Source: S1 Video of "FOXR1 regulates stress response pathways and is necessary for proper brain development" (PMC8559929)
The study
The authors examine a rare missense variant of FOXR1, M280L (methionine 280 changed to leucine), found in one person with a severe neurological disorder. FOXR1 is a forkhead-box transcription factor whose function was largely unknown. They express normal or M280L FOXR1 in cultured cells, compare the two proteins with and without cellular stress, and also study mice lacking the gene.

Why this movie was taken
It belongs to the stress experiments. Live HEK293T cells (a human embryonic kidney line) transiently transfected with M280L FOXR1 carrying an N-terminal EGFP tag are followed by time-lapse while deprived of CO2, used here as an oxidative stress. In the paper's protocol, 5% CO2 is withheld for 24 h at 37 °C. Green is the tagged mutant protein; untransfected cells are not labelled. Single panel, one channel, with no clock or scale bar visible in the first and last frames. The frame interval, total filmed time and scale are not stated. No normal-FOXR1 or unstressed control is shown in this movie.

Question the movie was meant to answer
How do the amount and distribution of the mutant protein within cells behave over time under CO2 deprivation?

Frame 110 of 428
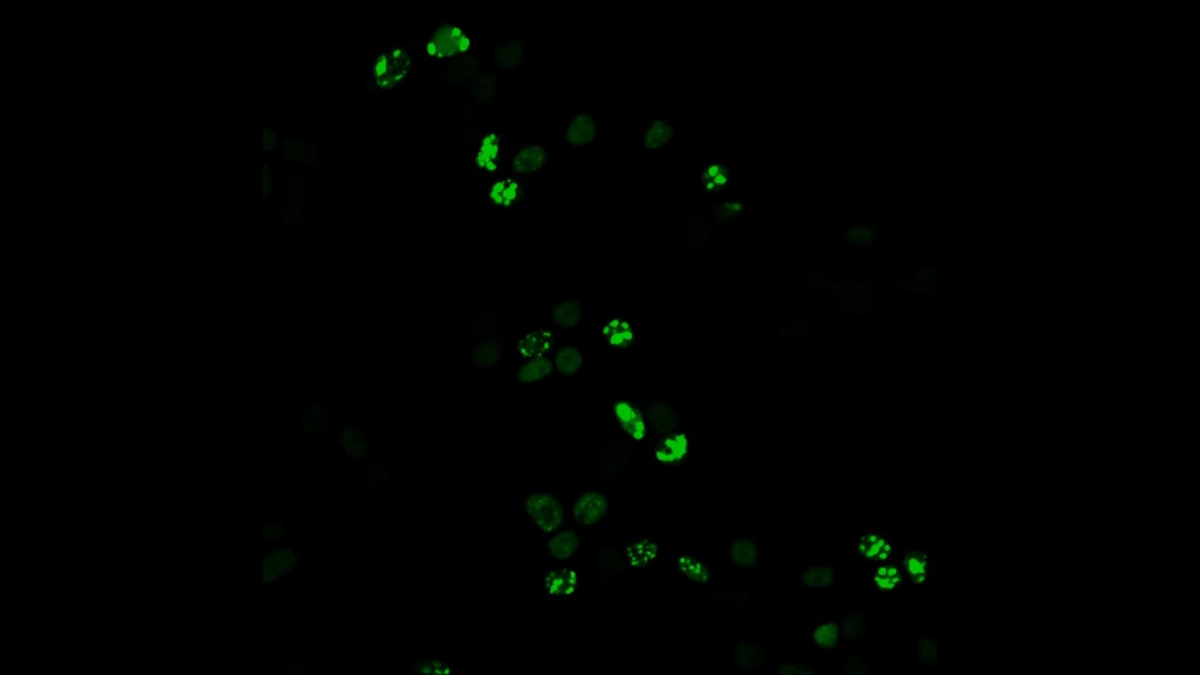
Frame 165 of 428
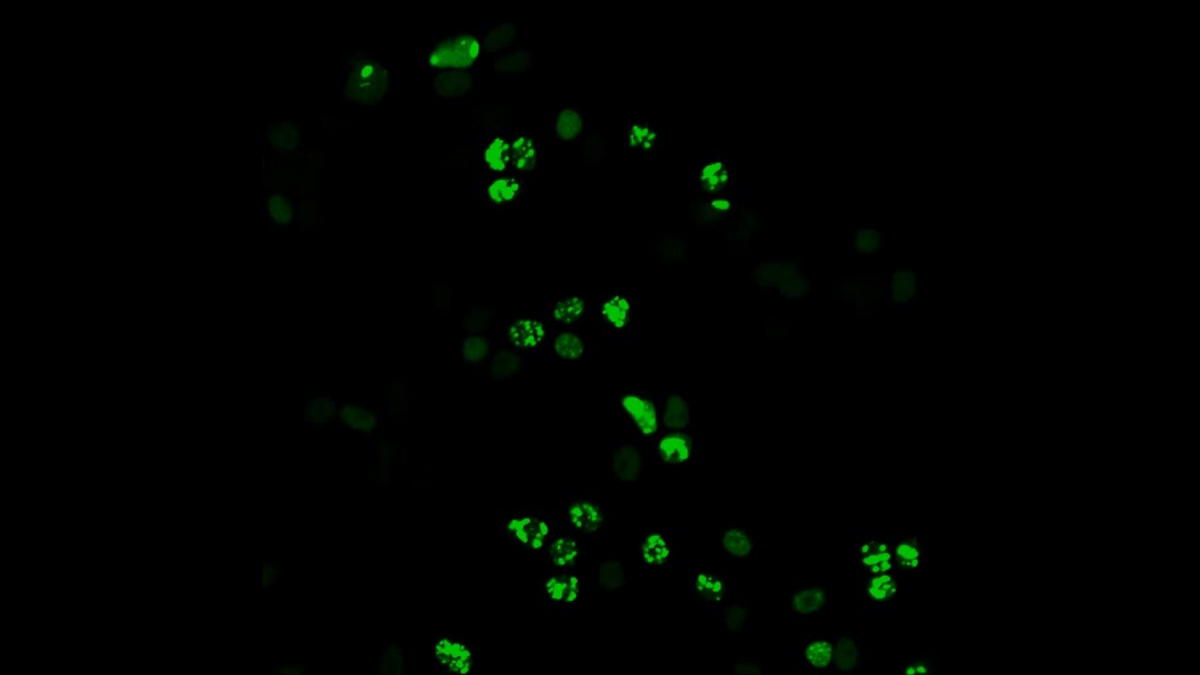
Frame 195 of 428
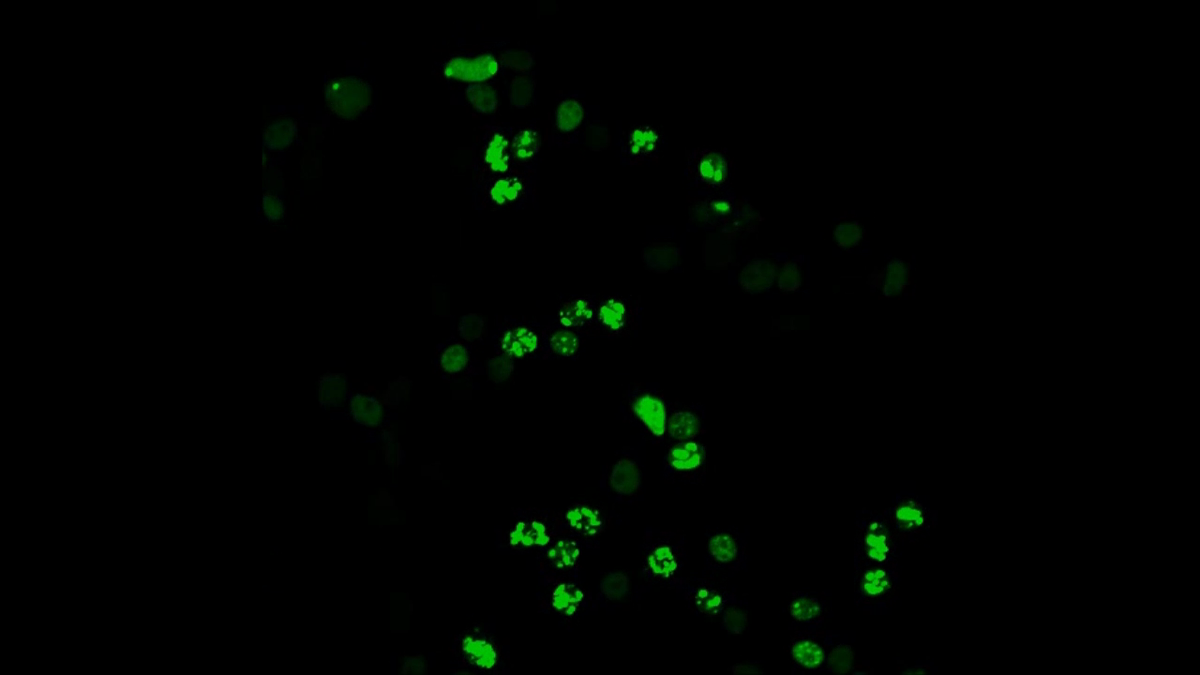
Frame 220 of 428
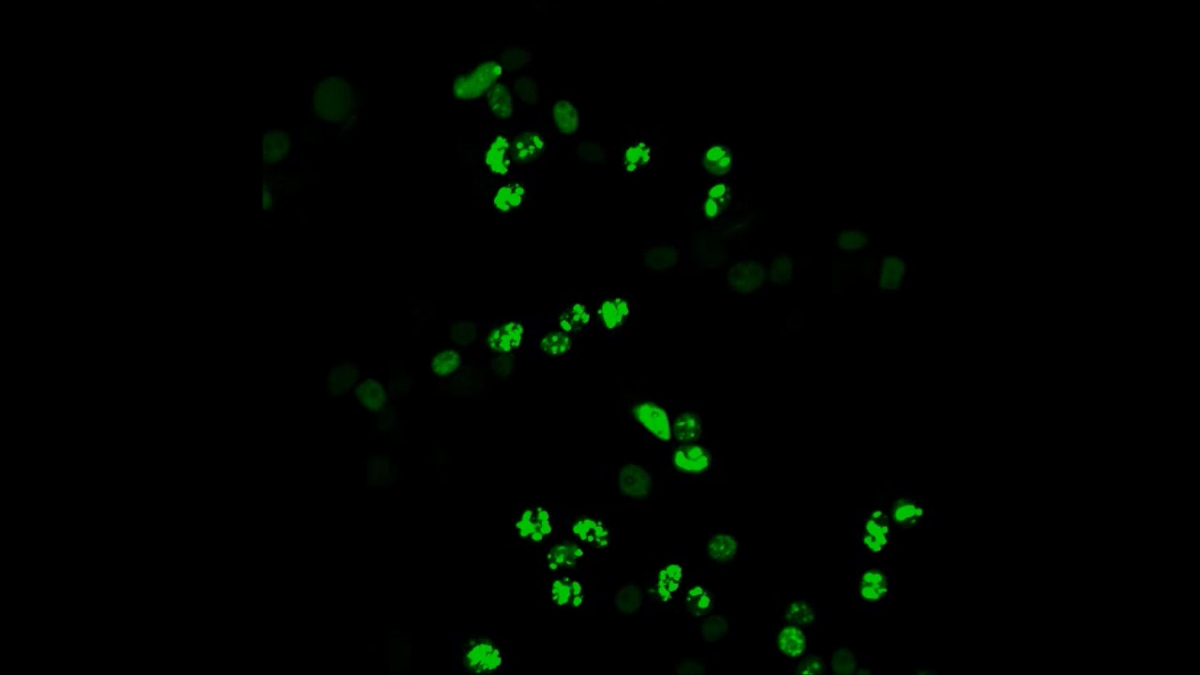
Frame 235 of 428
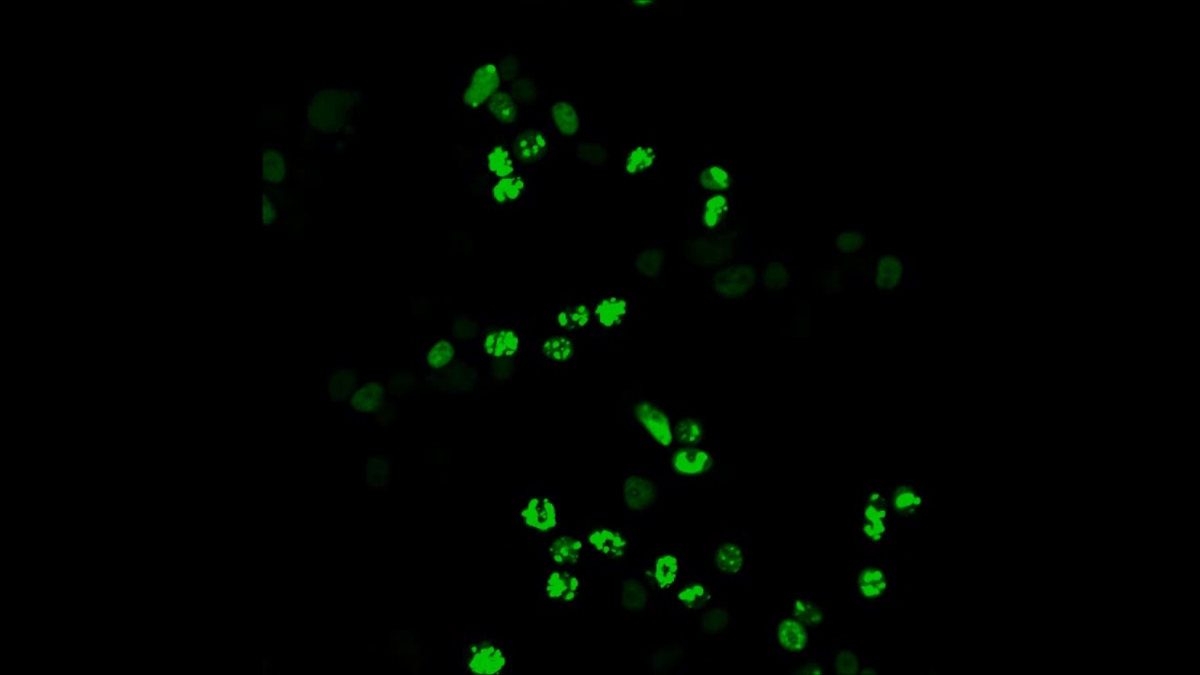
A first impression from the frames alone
One of the brightest clustered nuclei becomes smooth and does not recluster as its signal falls. Frames: the nucleus is patchy at 1-61, has a dense end body at 98-134, is nearly filled with M280L around a small round gap by 195-220, and is smooth and steadily dimmer from about 253 to the end. While dimming it passes through brightness levels at which other nuclei are punctate, yet no foci return and no spill beyond the outline is seen. Established: a simple concentration-driven condensate should be path-independent and reappear in its two-phase range. Inference: the protein or nucleus has changed state, for example through chaperone induction, modification, or cleavage leaving soluble EGFP, or the dense phase filled the nucleus and then loosened. Saturation at 147-220 hides whether clusters persisted inside the filled nucleus.

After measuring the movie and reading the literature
Mutant FOXR1 clumps fade back in two nuclei
In 2 of about 33 tracked clumped nuclei in one movie, clumps of the disease-linked FOXR1 protein gave way to an even glow inside a nucleus that stayed intact, while most neighbours kept their clumps; the cause was not tested.

What cannot be tested comes first. There is one colour, one plane and a display that clips at the bright stage, so the cause is open and total protein in the key nucleus cannot be balanced across the change.

The M280L form of FOXR1 gathers into bright nuclear clumps when cells are deprived of CO2, and the paper treats these as insoluble, misfolded aggregates that fuse. In 2 of about 33 tracked clumped nuclei in this movie, the clumps went away inside an intact nucleus.

The nucleus picked by the first reader can be followed without a break. Its clumps go at about frames 140-180, earlier than stated: patchiness halves (0.187 to 0.099) and the dimmest tenth of the nucleus brightens from 87 to 155. Fading comes later, by about half every 125 frames from frame 290. After about frame 285 nothing is clipped and it is smooth. At the same median it was patchy at the start (133, 0.198) and smooth later (132, 0.080). Against this, it had loosened and re-clumped once before, at frames 41-140, and the earliest frames are near clipping.

A second nucleus, top left, brightens between its clumps, which then shrink and are almost gone by frame 265. It is clumped at median 74 and nearly smooth at 79-88. But here the last clumps vanish while the signal is already falling (119 to 88), and faint specks return. So dispersal before fading is seen in 1 of 2. A third cell swells and is probably dying or dividing; it is not counted. In neither PMA movie did an intact nucleus do this.

The reader's inference of a changed state is partly supported, by the same-cell comparisons only. Comparison between nuclei is weak: one stays smooth at 86, and clumping began at medians of 18-90 elsewhere. Free EGFP is unlikely, since GFP alone fills the cytoplasm in Fig 3A. Focus loss is unlikely because neighbouring clumps stay sharp. Chaperones, modification and pH are guesses.

Figs 3, 6 and 7 and the passages read do not mention dispersal. The nearest paper opened reports mobile, exchanging ataxin-1 nuclear accumulations; huntingtin inclusions in yeast were never seen to disappear. What is left as new is dispersal without division for this protein, in two nuclei of one movie. Unsaturated stacks with FRAP, with and without HSP70 or proteasome inhibition, would settle it.

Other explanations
1. Dense phase fills the nucleus then loosens (about 15%). For: A is nearly filled and clipped at f170-220. Against: B loses its clusters with an unsaturated nucleoplasm and shrinking islands.
2. Focus or nuclear shape change (about 12%). For: A elongates and its upper end blurs at f229-271; single plane. Against: smooth for over 120 frames with edge and holes visible; neighbours' foci sharp.
3. Cleavage to free EGFP (about 5%). For: weak low-weight bands in the GFP panel of Fig 7D, in WT and mutant. Against: GFP alone fills cytoplasm in Fig 3A; A and B stay nuclear. Not tested by a second tag.
4. Dying cell (about 5% for A and B; likely for C, which swells into a large dim round body and loses its last aggregate by about f213). A and B keep moving and changing shape to the end; no death marker.
5. Simple fall below the clustering threshold (about 3% for A, which is smooth at high level; a larger share for B after f300).
6. Tracking swap: excluded for A by continuous series.
7. Bleaching: does not explain it alone. Of 9 other smooth tracks, 7 end at 84-101% of maximum sum, 2 at 34% and 54%; A itself falls to 50%.
Threshold differs between cells: one nucleus stays smooth up to median 86 (track 25), so comparing A with other nuclei is weak evidence of hysteresis.

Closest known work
Nearest opened: PMC2200796 (passages). GFP-ataxin-1 nuclear accumulations move, fuse and exchange rather than being static aggregates, and re-form after mitosis. Same: a disease protein's nuclear 'aggregates' are dynamic in live cells. Left as new: dispersal without division in an intact nucleus, for FOXR1 M280L, 2 of about 33 nuclei.
PMC8559929 (source, opened): formation, fusion, insolubility; not reversal.
PMC6749095 (opened, passages): huntingtin inclusions in yeast exchange material but none disappeared in about 360 h of imaging; opposite outcome.
PMC8641933 (opened, passages): FOXN1 nuclear condensates with altered mobility in C-terminal mutants; FRAP, no dissolution in passages read.
PMC7538195 (abstract only): most heat-aggregated human proteins disaggregate during recovery, in bulk.
The FOXR1 M280L search found no follow-up on reversal.

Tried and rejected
Automatic search for clustered-to-smooth nuclei flagged many tracks; montages show most S1 hits were saturation, swaps (31; end of 24) or nuclei cut by the frame edge (73, 18). S2 hits were swaps, focal loss, edge loss or disrupted cells. The simple tracker for B merged with its neighbour after about f180, so late B values use hand-placed positions and B's totals are rough. Ring signal outside A was zero, too clipped to prove absence of cytoplasmic protein. The comparison of A with other nuclei's onset levels was dropped as main evidence. Not run: any FRAP, z-stack, second-tag or inhibitor test (no data exist).

